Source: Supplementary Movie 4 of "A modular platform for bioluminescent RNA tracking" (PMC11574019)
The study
The authors build "RNA lanterns", two halves of a split NanoLuc luciferase fused to the RNA-binding proteins MCP and PCP. The halves are designed to come together on a short RNA tag (M-3-P) and, with the substrate furimazine, give off light without excitation light.

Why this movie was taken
It is one of three sample movies (3-5) of a model transcript, CDK6, in living cells under stress. HEK293T cells stably expressing the lanterns were transiently transfected with CDK6-M-3-P-IRES-GFP (the Methods name the fluorescent protein as Staygold). Medium with furimazine (30 µM) and sodium arsenite (0.5 mM, a stressor) was added for imaging. Single panel, greyscale; grey level should be luminescence, reporting lantern assembled on tagged RNA, also affected by lantern level and substrate supply. EMCCD camera, 40x oil objective, consecutive 90 s acquisitions, stated as 60 min in all; 35 frames, no clock printed, so exact frame times are unsure. Scale bar 20 µm.

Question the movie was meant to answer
How do the level and distribution of the luminescent signal in each cell behave over time during arsenite treatment?

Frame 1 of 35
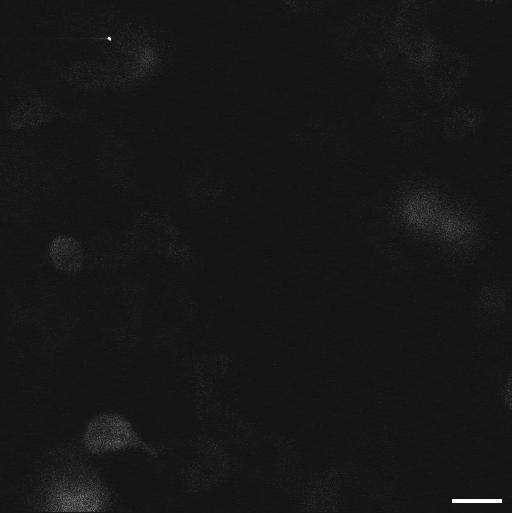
These HEK293T cells make both lantern proteins, MCP and PCP each carrying half of NanoLuc. When the two bind their neighbouring hairpins on the M-3-P tag of the CDK6 transcript, the luciferase halves meet, oxidise furimazine and emit light, so luminescence reports tagged RNA wherever it sits. Arsenite is the challenge: in other work it activates the kinase HRI, which phosphorylates eIF2α and blocks translation initiation; ribosomes run off, and the freed mRNAs can condense with G3BP1 into stress granules within tens of minutes. The movie asks whether the tagged transcript changes in amount or gathers into such foci.

At the start, the cells emit weakly and very unequally. A rounded cell, a cell with a thin tapering process and a few blurred cells, probably lying above the focal plane, outshine many barely visible neighbours. Transient transfection gives each cell a different plasmid dose, which probably explains much of this, though lantern level and early furimazine uptake could contribute, and unbound halves may add background. Within the sharper cells the signal is diffuse, with no convincing granules; the single saturated point with a streak is probably a detector event. The RNA therefore appears dispersed at this resolution, though photon noise could hide small clusters.

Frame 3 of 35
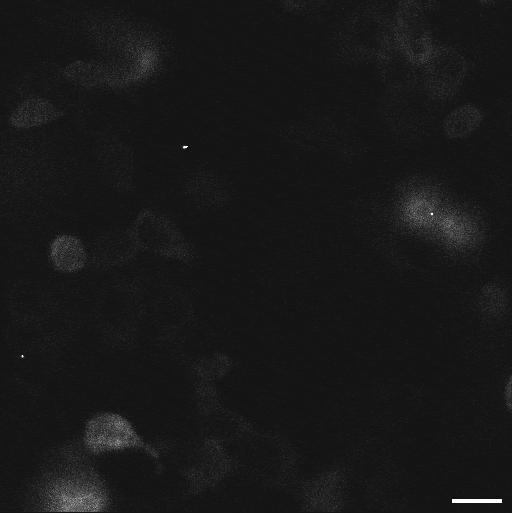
The cells emit more strongly within about three minutes, brightly and weakly glowing ones together, including the rounded cell, the cell with the process and the blurred pair. Such a shared, stepwise rise most likely reflects furimazine entering the cells and feeding lanterns already assembled. New CDK6 transcription would probably be slower and less synchronous, though warming or a small focus drift could contribute, and luminescence alone cannot exclude a change in RNA.

With more photons, the faint cells gain outlines. One beside the rounded cell has a darker centre enclosed by a brighter rim, probably a nucleus surrounded by cytoplasmic tagged RNA, as expected for exported mRNA, but without a nuclear marker this is tentative. The thin process also shows farther toward its tip, more likely revealed than newly grown.

The RNA signal remains diffuse, with no persistent foci. Isolated saturated points change place every frame, supporting detector events rather than granules.

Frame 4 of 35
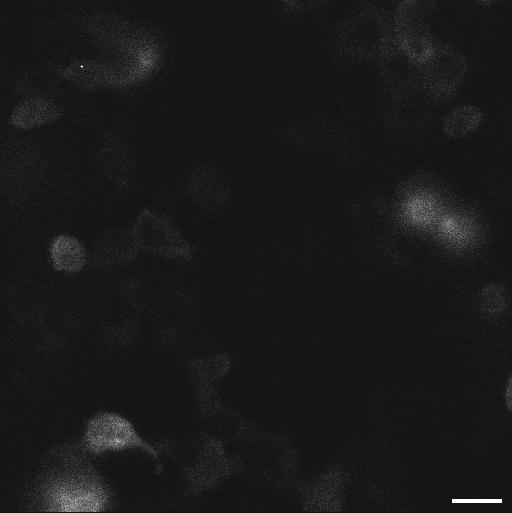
The cells go on gaining light without a break, and the tagged CDK6 RNA stays broadly dispersed. The rounded cell, the cell with the process, the blurred pair and the teardrop-shaped cell each brighten by about a quarter to a third in this one step, as fast as before, and since the start they have risen roughly two- to threefold. Cells of very different brightness gain by a similar factor, which fits one shared multiplier such as furimazine reaching every cell; new RNA would have to be made in the same proportion everywhere.

The cell with the process has a brighter patch at the edge of its body, near the base of the process. It has been there since the first frame at nearly the same contrast, so it is not a redistribution under arsenite. It is a few micrometres across and soft-edged, more likely thicker cytoplasm or crowded RNA beside the nucleus than a stress granule, which in other work is usually smaller and sharper. The process glows continuously to its hooked tip, so lantern signal extends along it. No cell yet shows the multiple compact foci expected of arsenite-driven condensation, which is unsurprising this early.

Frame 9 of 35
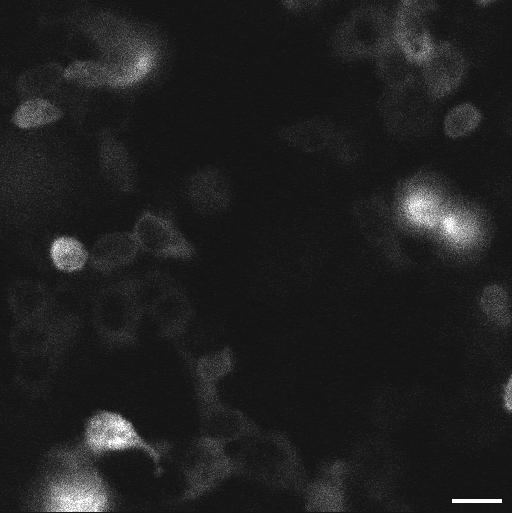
The cells keep gaining light together: luminescence climbs in every step of these seven to nine minutes and roughly triples in the rounded cell, the teardrop cell, the upper cluster and the faint neighbours alike. This equal proportional gain in bright and dim cells favours furimazine accumulating inside them, or warming that speeds the enzyme. More tagged CDK6 RNA or further lantern assembly could contribute, and light alone cannot separate these.

The extra photons strengthen the case for cytoplasmic RNA. The oval cell beside the rounded one, its triangular neighbour and several cells in the faint cluster below now show dark, nucleus-sized centres ringed by signal.

The patch in the cell with the process is harder to pick out, but mainly because the surrounding body is nearing the display limit; it stays in place and gives no sign of RNA moving. No cell shows newly formed, persistent granules, so arsenite has not yet visibly condensed this transcript, although small or faint clusters could escape detection.

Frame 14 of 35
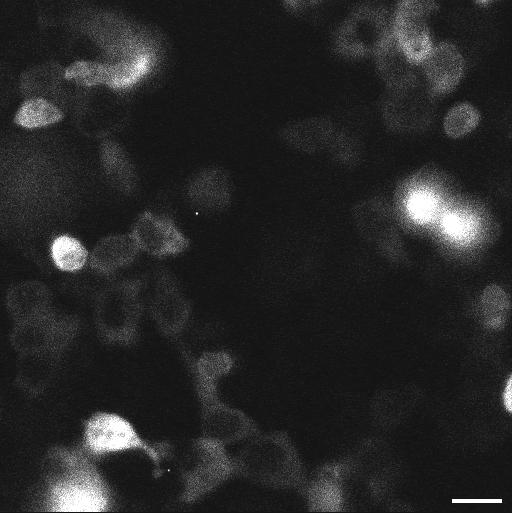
The cells are still brightening together some 20 minutes in, but the rise is now running out: most unsaturated cells gained about 15 to 20 percent per frame at the start of this interval and only a few percent at its end. Since the first frame the dim, unsaturated cells have gained roughly ten- to fifteenfold. Furimazine uptake approaching its limit remains the simplest shared cause. In other work arsenite prolongs the life of some mRNAs (PMC2246143), but slower decay alone could hardly multiply a transcript so much in 20 minutes. The brightest cells now partly reach the display limit, so further gains or internal structure there could be hidden.

The dim cells are the better place to look for condensation. Cells below the oval one, and one in the upper cluster, show clear dark centres inside glowing rims, which fits tagged RNA staying mainly cytoplasmic.

The triangular cell changes most in form: its pointed end shortens and its rim becomes patchier. It may be retracting under stress, although normal motility could do the same. Its patches are broad and soft, so I would not call them stress granules. A cell near the right edge also pushes out a rounded lobe, so cell edges are active.

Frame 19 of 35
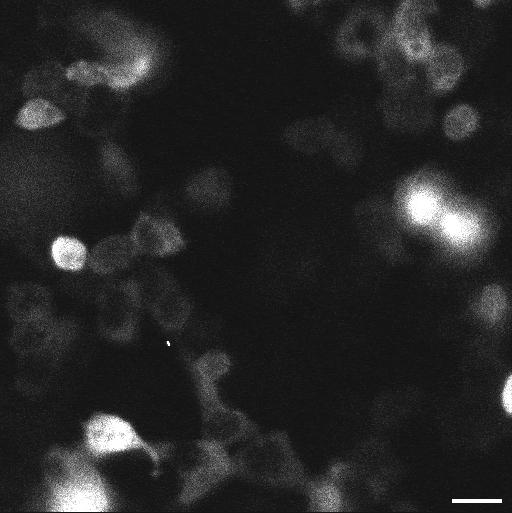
The lanterns' light output peaks at about frame 15, dips briefly and is turning up again by about half an hour. Most cells lose roughly 5 to 13 percent by frames 17 and 18, the teardrop cell and the upper clusters most, and several have begun to recover in this frame. The cell at the right edge instead keeps gaining, and one chain cell hardly dips. A fall shared by most cells and reversed within minutes is unlikely to be loss of tagged CDK6 RNA; a passing change in substrate supply or temperature is more plausible. The cells do not blur as they dim, which makes a whole-field focus slip less likely.

The rings in the upper cluster stay clear, while the cell below the oval one narrows, squeezing its dark centre. That looks like a change in cell shape or height rather than RNA entering the nucleus.

The triangular cell's tip keeps drawing in, and its glowing cytoplasm forms a denser wedge beside the dark centre; its rim is smoother, so the earlier patchiness was not the start of granule formation. The right-edge cell's lobes disappear, so they were transient. The thin process persists. The transcript still forms no clearly established compact foci.

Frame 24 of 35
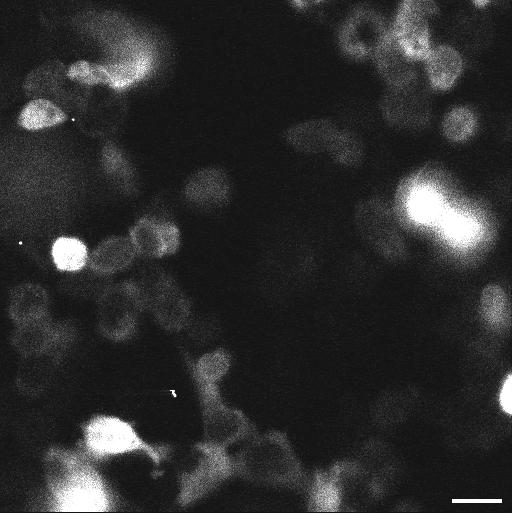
The lanterns brighten sharply again, by about 35 to 40 minutes: unsaturated cells gain roughly 40 to 65 percent from the low point of the dip, mostly before frame 22, and then slow. The teardrop, oval, chain and upper-cluster cells rise by similar proportions, so a shared cause such as furimazine supply or temperature again fits best; slower RNA decay would not be expected to act so abruptly everywhere. Most of the rounded cell is now at the display limit.

The triangular cell loses its pointed end by about frame 21 and stays rounded, with its cytoplasmic signal gathered beside a sharp dark centre, probably the nucleus. This completes its earlier shortening, so retraction is likely, perhaps from stress-weakened adhesion, though ordinary motility remains possible. The cell with the process begins to raise a small knob on its upper edge, so cells are extending as well as retracting.

The dim cell beside the teardrop cell now contains one small speck that stands out from its surroundings in both of the last two frames, after a fainter hint at nearly the same place. It may be a first RNA cluster, but it is single and weak. Elsewhere tagged CDK6 RNA remains mainly diffuse, although saturation hides the brightest cells' interiors.

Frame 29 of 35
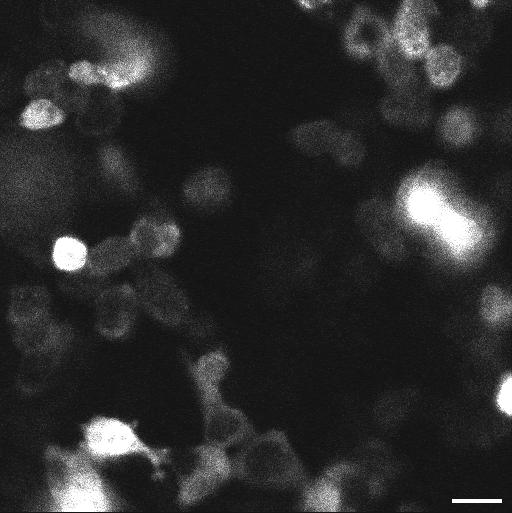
The lanterns' light output is now level in most cells, about 42 to 48 minutes in. The exceptions diverge: the ring cell of the upper cluster gains about a quarter, while the triangular cell, the large blurred cell at the bottom and the round cell below the upper cluster weaken. That round cell also blurs steadily, so it is probably rising out of focus as it rounds. Local height, cell-specific substrate use or RNA level could explain the rest; a single shared supply no longer does.

The ring cell shows a brighter rim around its dark centre, as does a chain cell near the bottom, supporting mainly cytoplasmic tagged CDK6 RNA. In the dim cell beside the teardrop cell, the speck persists in every frame and now glows about twice as brightly as its surroundings. A spot that stays in place this long is not detector noise, and a small RNA cluster is possible, but one spot without a granule marker is not proof of a stress granule. The round upper-cluster cell is finely mottled, close to noise.

The cells keep remodelling: the teardrop cell becomes blunter and one end of the dim elongated pair draws in, while the cell with the process extends a lasting knob from its upper edge and its process gains a branched tip. Arsenite may drive this, but without an untreated comparison ordinary motility remains possible.

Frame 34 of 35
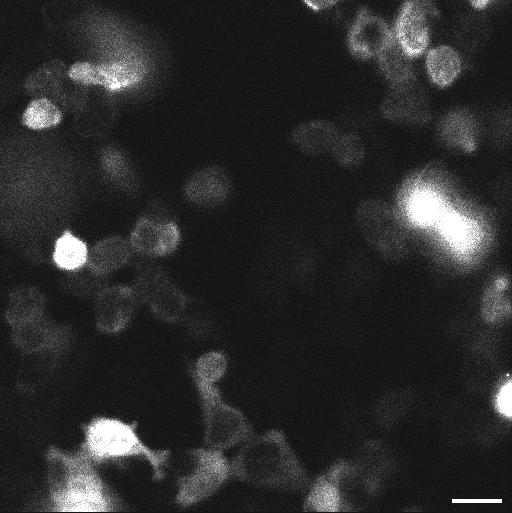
The lanterns' light output has begun a slow, uneven decline, about 50 to 57 minutes into imaging. The field loses about 4 percent in this interval; the blurred bottom cell and the arc-shaped cell fade by about 15 percent, while the upper-cluster ring cell and the cell below the oval one still gain. Furimazine depletion or enzyme inactivation could explain a fall without any loss of tagged CDK6 RNA, and some of the unevenness is probably cell height.

The cells' edges are active. The rounded cell abruptly raises a small point at frame 32. The right-edge cell buds a rounded lobe about 5 µm wide that becomes brighter than its body. The round cell below the upper cluster shows a sharp, bright corner while its body blurs and dims, as if the cell were lifting and one point stayed in focus. These may be blebs, protrusions or attachment points; their brightness could reflect thickness or focus as well as RNA.

The speck in the dim cell beside the teardrop cell persists through every frame, about 2 µm across and more than twice as bright as its surroundings. It is the best candidate for an RNA cluster, but it remains one spot. Elsewhere the signal is diffuse, with a dark centre now visible in the elongated upper-cluster cell, so widespread condensation is not seen.

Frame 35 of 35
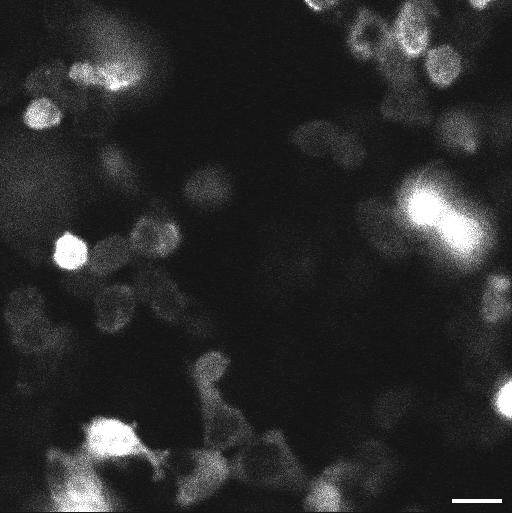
The lanterns' light output slips a little further in this last step, continuing the slow decline: the teardrop cell, the arc-shaped cell, the blurred bottom cell and the top chain cell each lose about 4 to 5 percent, while the oval cell and a few others hold. Over the last nine frames the field has lost about 7 percent. Fading substrate or enzyme activity is the simplest explanation, with no clear sign of tagged CDK6 RNA being lost.

The rounded cell's point becomes shorter and blunter after only a few frames, so it was a passing protrusion, perhaps a bleb. The teardrop cell rounds a little further, and the bright lobe on the right-edge cell persists. These cells are still remodelling their edges, but arsenite's role remains unproven without an untreated comparison.

The speck in the dim cell beside the teardrop cell is now at its most distinct, about 2.7 times as bright as its surroundings. Its slow strengthening over more than 15 minutes in nearly one place fits a growing RNA cluster, though better focus on a fixed structure could look the same. Across the movie most cells gained light, dipped once, rose again and then faded slightly, while their signal stayed mainly diffuse, without widespread visible condensation.

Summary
HEK293T cells make two lantern halves that meet on the M-3-P tag of CDK6 RNA and emit light by oxidising furimazine. At the start the cells were dim and unequal, probably reflecting different plasmid doses. Bright and dim cells then gained light by similar proportions, roughly ten- to fifteenfold in unsaturated cells by frame 14 (about 20 to 23 minutes). The rise slowed, output dipped by about 5 to 13 percent in most cells around frames 17 and 18, climbed again by roughly 40 to 65 percent by frame 24, levelled off near frame 26 and then declined slowly, by about 7 percent for the whole field by frame 35 (51 to 60 minutes). Shared, proportional changes are most simply explained by furimazine supply, with temperature possible; slower RNA decay alone could hardly give so large and fast a rise. In two other arsenite movies of the same transcript (Movies 3 and 5) the light also rises and then fades, but on quite different schedules, which suggests that sample-to-sample delivery matters more than a fixed arsenite response.

Many cells showed signal around a dark, nucleus-like centre, suggesting mainly cytoplasmic tagged RNA. The signal stayed mostly diffuse, but one speck appeared in a dim cell and strengthened. Some cells rounded or shortened, while others extended knobs, points or lobes. Arsenite is expected to block translation, but the movie does not show that step directly.

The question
The movie answers this partly. Level: luminescence rises strongly from frame 1 to 14, dips at 17 to 18, recovers by 24, is level to about 26 and then falls slightly and unevenly. Late on, the upper-cluster ring cell still brightens, while the arc-shaped cell, the blurred bottom cell and a round cell that drifts out of focus fade. Distribution: it remains mainly diffuse and apparently cytoplasmic, clearest in the upper-cluster ring cell and the chain cells; the dark centres of the oval cell and the cell below it become less distinct, perhaps as these cells change height or shape. One speck persists from about frame 23 to 35, but no cell forms many compact foci. In other cells 0.5 mM arsenite gives stress granules in most cells within 30 minutes (PMC5344523), yet after an hour of arsenite only about 9 percent of an untethered reporter mRNA sat in granules in U-2 OS cells (PMC9243116), so a mainly diffuse signal does not show that granules are absent. Saturation, noise and defocus could also hide small clusters. Without an untreated, RNA-level or substrate control, neither the light changes nor the shape changes can be attributed to arsenite.

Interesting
1. The speck in the dim cell beside the teardrop cell is about 2 µm across. It stands out from frame 23 and grows from about 1.7 to 2.7 times its surroundings by frame 35. I am confident that it is real and not noise, but unsure what it is: an RNA cluster, a stress granule, a small fold of cytoplasm or a structure coming into focus. A G3BP1 marker with z-stacks, then CDK6 smFISH, would tell.

2. The cell with the thin process raises a knob on its upper edge between frames 24 and 25 that lasts to the end, and the process gains a branched tip. The knob is new rather than revealed by brightness, because it is absent when earlier frames are compared at matched brightness. It could be a filopodium, bleb or retraction fibre. A membrane dye with and without arsenite would test this.

3. The triangular cell starts with bright cytoplasm in its pointed end, beside a dark centre. As the point draws in between frames 10 and 21, this signal is packed into a dense wedge on the same side, so the asymmetry is probably thicker cytoplasm rather than RNA moving. The teardrop cell rounds later, after about frame 25. Stress may weaken adhesion or alter contractility, but the cause is uncertain. Untreated controls with actin and paxillin markers, plus a volume marker, would help.

